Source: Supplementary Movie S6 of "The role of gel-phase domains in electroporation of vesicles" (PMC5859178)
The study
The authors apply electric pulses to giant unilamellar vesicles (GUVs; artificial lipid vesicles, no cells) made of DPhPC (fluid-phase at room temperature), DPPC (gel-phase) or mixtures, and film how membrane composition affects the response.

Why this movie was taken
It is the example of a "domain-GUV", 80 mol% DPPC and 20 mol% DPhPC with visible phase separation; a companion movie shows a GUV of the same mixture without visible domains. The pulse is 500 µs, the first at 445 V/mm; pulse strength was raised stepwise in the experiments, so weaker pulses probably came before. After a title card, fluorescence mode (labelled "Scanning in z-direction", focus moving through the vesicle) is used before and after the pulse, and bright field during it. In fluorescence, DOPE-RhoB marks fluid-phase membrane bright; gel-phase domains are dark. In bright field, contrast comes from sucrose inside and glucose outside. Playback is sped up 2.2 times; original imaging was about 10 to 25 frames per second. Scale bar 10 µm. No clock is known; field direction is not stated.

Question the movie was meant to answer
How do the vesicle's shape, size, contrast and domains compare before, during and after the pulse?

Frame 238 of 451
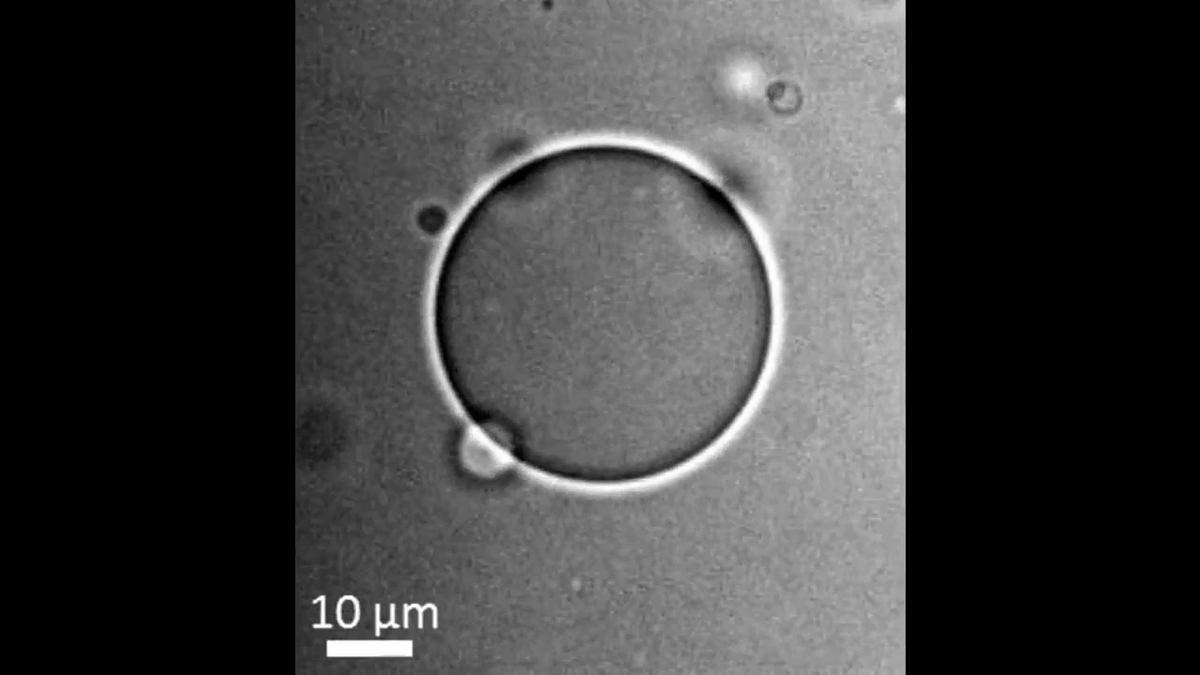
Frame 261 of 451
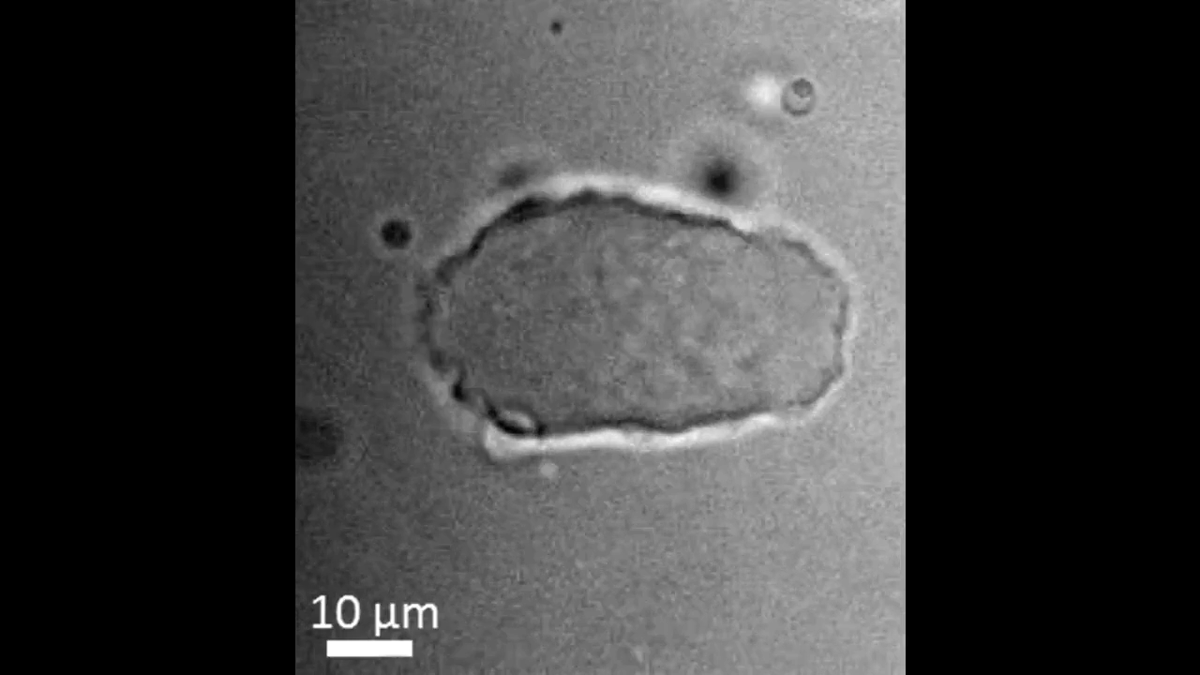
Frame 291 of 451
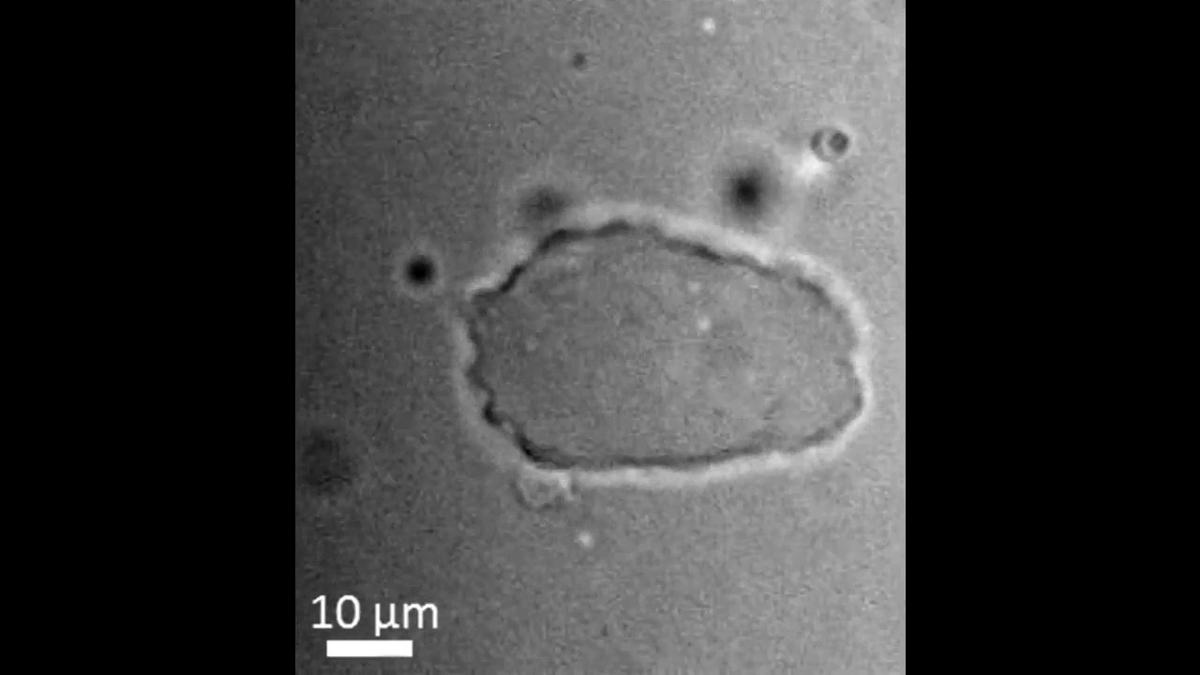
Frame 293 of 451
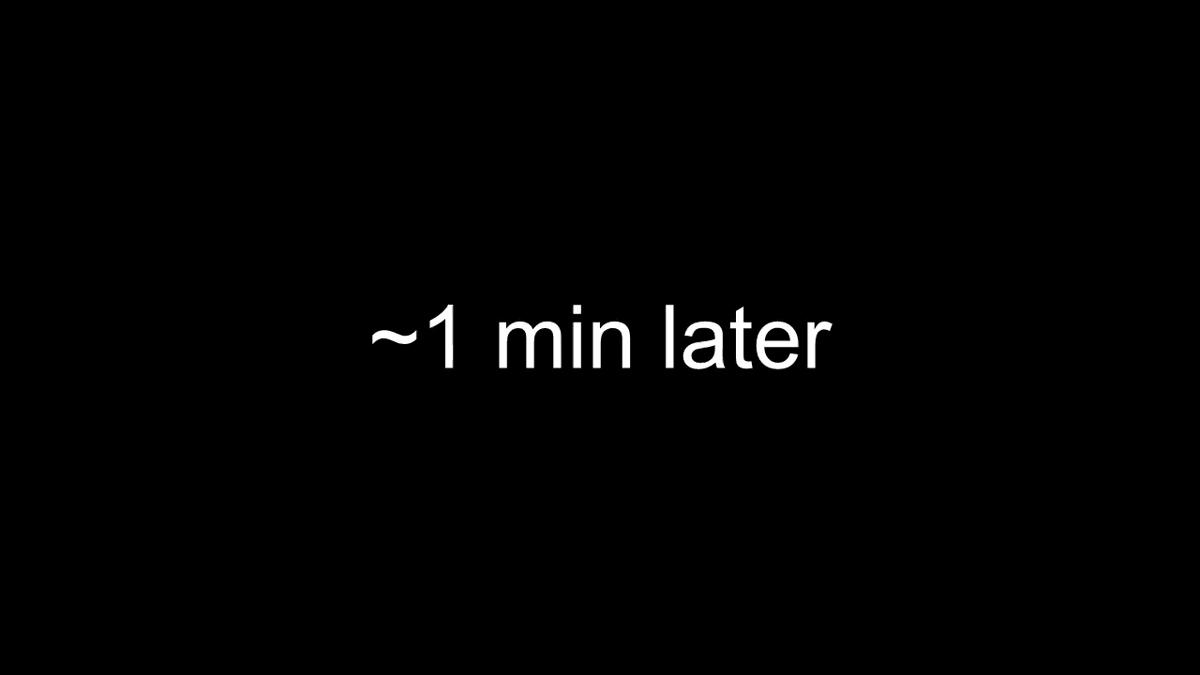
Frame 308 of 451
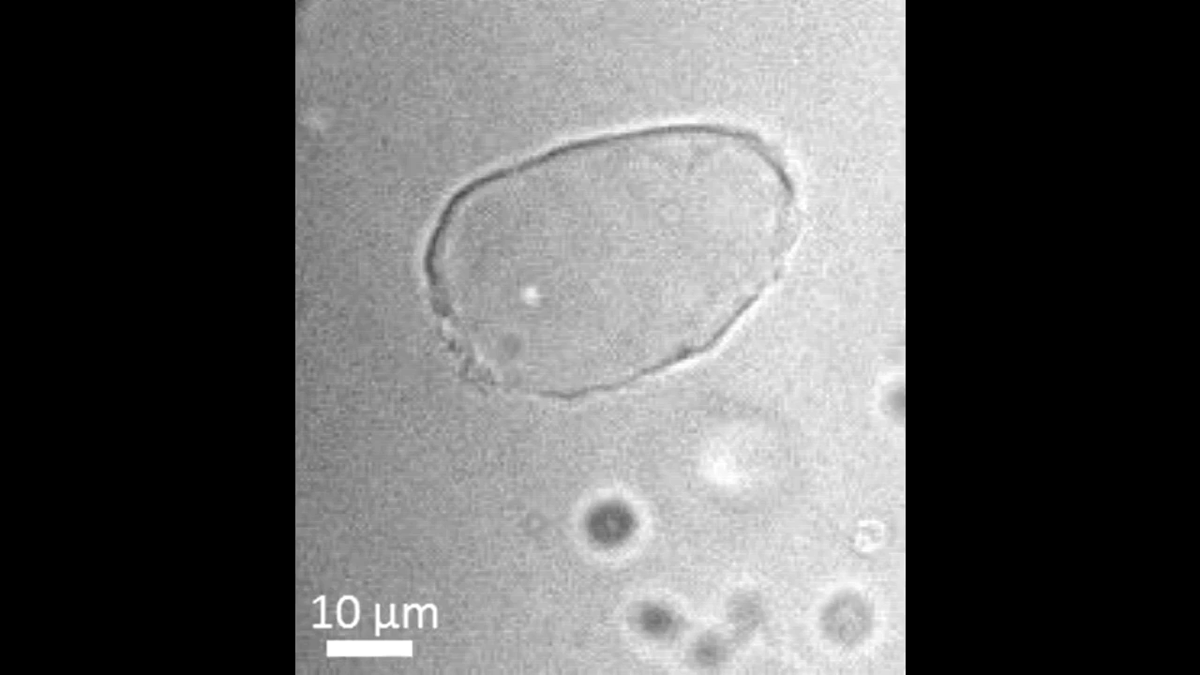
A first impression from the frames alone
Volume falls at once, sugar contrast fades later: bulk ejection followed by slow exchange. Seen: the sphere of about 39 µm becomes about 60 by 27 µm in one exposure and then about 50 by 28 µm, while the interior stays about as dark against the bath. The contrast fades afterwards (frames 261-291 and across the gap), when the outline area changes little. Inference: a taut sphere cannot take a 60 by 27 µm mid-section without losing volume or stretching. Keeping its volume would need a depth near 37 µm and about 8% more area, before counting the visible wrinkles. Solution was therefore probably expelled whole through large openings, and smaller or slower leaks then exchanged the sugars. Viscous outflow through a hole scales with about the cube of its radius and diffusion with about the first power, so the two stages may report two pore populations: brief and large, then small and lasting. Depth and exact exposure time are unknown.

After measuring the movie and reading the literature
Shape change first, sugar contrast fades slightly later
In one artificial vesicle a strong electric pulse changes the shape within one camera frame while the optical contrast fades over the next few seconds; a loss of volume is likely but unmeasured, and the source paper already discusses both outflow and lasting leakiness.

First what is missing. Volume was not measured: depth is unfilmed, and my attempt to recover it from the z-scans failed on uneven scan speed and cuts. Pore sizes cannot be tested here. What follows concerns one vesicle and one pulse.

Seen. A 40 µm vesicle of mostly gel lipid with fluid domains becomes about 60 by 28 µm in the first image after the pulse, 53 by 29 in the next, and settles at about 48.5 by 29.5 µm with a wrinkled outline. It never rounds up. Interior darkness is kept at first (0.068 before, 0.073 in frame 261), then falls to 0.030 by frame 291 and to zero after the minute gap. The outline settles in 2.6 images and the contrast in 8.6, with separate intervals.

Against clean staging. The edge halo falls at once, and when 90% of the later area change is done, 68% of the filmed contrast loss is done too. These are overlapping rates, not two steps.

Other movies. S5 repeats the order in part: section down 6% with interior contrast unchanged, but its halo had already weakened and area and halo then fall together. S1 fades and shrinks together by eye, S2 fades without outline change, S4 does neither, S3 was not measurable. So it is clear in S6 and partial in 1 of 5 others.

Volume, inferred. With no added membrane area the frame-240 shape holds at most 88-89% of the starting volume, with 3-5% added at most 92-96%. But with 5% added area the later shapes permit no loss. I rate loss likely, about 65%; its size is unknown.

Contrast is not sugar alone. In S2 it collapses at the pulse and partly recovers without lasting outline change. Mixed sugars cannot separate again, so part of the early signal is optical.

Two pore populations, untested. One slowly closing set could drive outflow and then diffusion. Under assumed frame rate and diffusion coefficient, the fade would need summed pore radii of 13-16 µm, which does not suit a few small leaks.

Known already. The source states short- and long-term permeability, efflux with glucose influx, and flux scaling as radius cubed; its Fig 6C shows what appears to be this vesicle before and after, and Fig S2 plots area for another domain vesicle. PMC8188222 shows macropores followed by persistent pores above 13 nm, by dye sizing. What is left is one joint timing curve, a small addition. Side-view depth and a dye-size series would decide the rest.

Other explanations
1. One set of pores closing slowly, driving outflow under tension and then diffusion (about 40%, overlaps the best explanation). For: area and contrast overlap in time in S6 and S5; the paper invokes simultaneous efflux and influx. Against: nothing filmed excludes a second set.
2. Optics: thickness, wrinkles, focus or height (about 50% for contributing, 10% for the whole fade). For: in S2 contrast drops at the pulse and partly recovers, which mixed sugars cannot do; S6 halo drops at once; gain and focus change across the gap. Against: contrast was steady before the pulse despite lateral drift (SD 0.003); the fade is close to monotonic over 25 images, mostly at constant outline. Thickness alone would have to fall about 60%.
3. No volume loss, but 4-9% extra area from stretch, separated domains or hidden folds (about 20%). For: hidden area is unknown; pores add apparent area; at 261-308 5% suffices. Against: the relaxed, wrinkled vesicle would have to be about 43-47 µm deep, deeper than the original sphere.
4. Outline loss from shed lipid (about 10% as sole cause). The paper infers loss of fluid lipid here. Against: shedding alone does not give a wrinkled, elongated vesicle; both may occur.

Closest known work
PMC8188222 (opened in passages) is nearest for the mechanism: charged fluid GUVs whose macropores close (about 50 ms) while submicroscopic pores larger than 13 nm persist, sized with several dyes; contrast is lost in 1-2 min. It normalises contrast after shape relaxation. Differs: fluid charged membranes, no gel domains, return to a sphere.
PMC5859178 (source, opened): fast efflux through macropores with r-cubed flux, slow contrast loss through long-lived defects. Differs: no joint timing for this vesicle.
PMC6544639 (opened in passages): fast macropore relaxation (about 1 and 10 ms) and slow dye uptake in actin vesicles. Differs: actin shell, no lasting elongation.
Left as new: only the joint area and contrast timing and a soft volume bound in one domain vesicle. Knorr et al. on gel vesicles is cited by the source; not opened.

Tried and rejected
Depth from the fluorescence z-scans: the pre-pulse sphere shows uneven scan speed (stall near frames 139-151), and there are cuts at 355/356 and 422/423, so post-pulse depth could not be calibrated. The first ring tracker failed on most sections; the second was pulled by a bright blob near frames 341-353 and failed in 427-448. First outlines at frames 240 and 250 were wrong and replaced. S5 outlines after the gap (262 on) failed; S2 outlines for frames 75-88 are partly wrong, so the numbers there (halo 0.07 rising to 0.32) are approximate, but the drop and recovery are also visible by eye (frames 75 and 100). Halo size across the gap was not compared. Paper-like single-exponential contrast loss was tried and does not fit well without a plateau: log-slope times are 17 images early and 42 late.

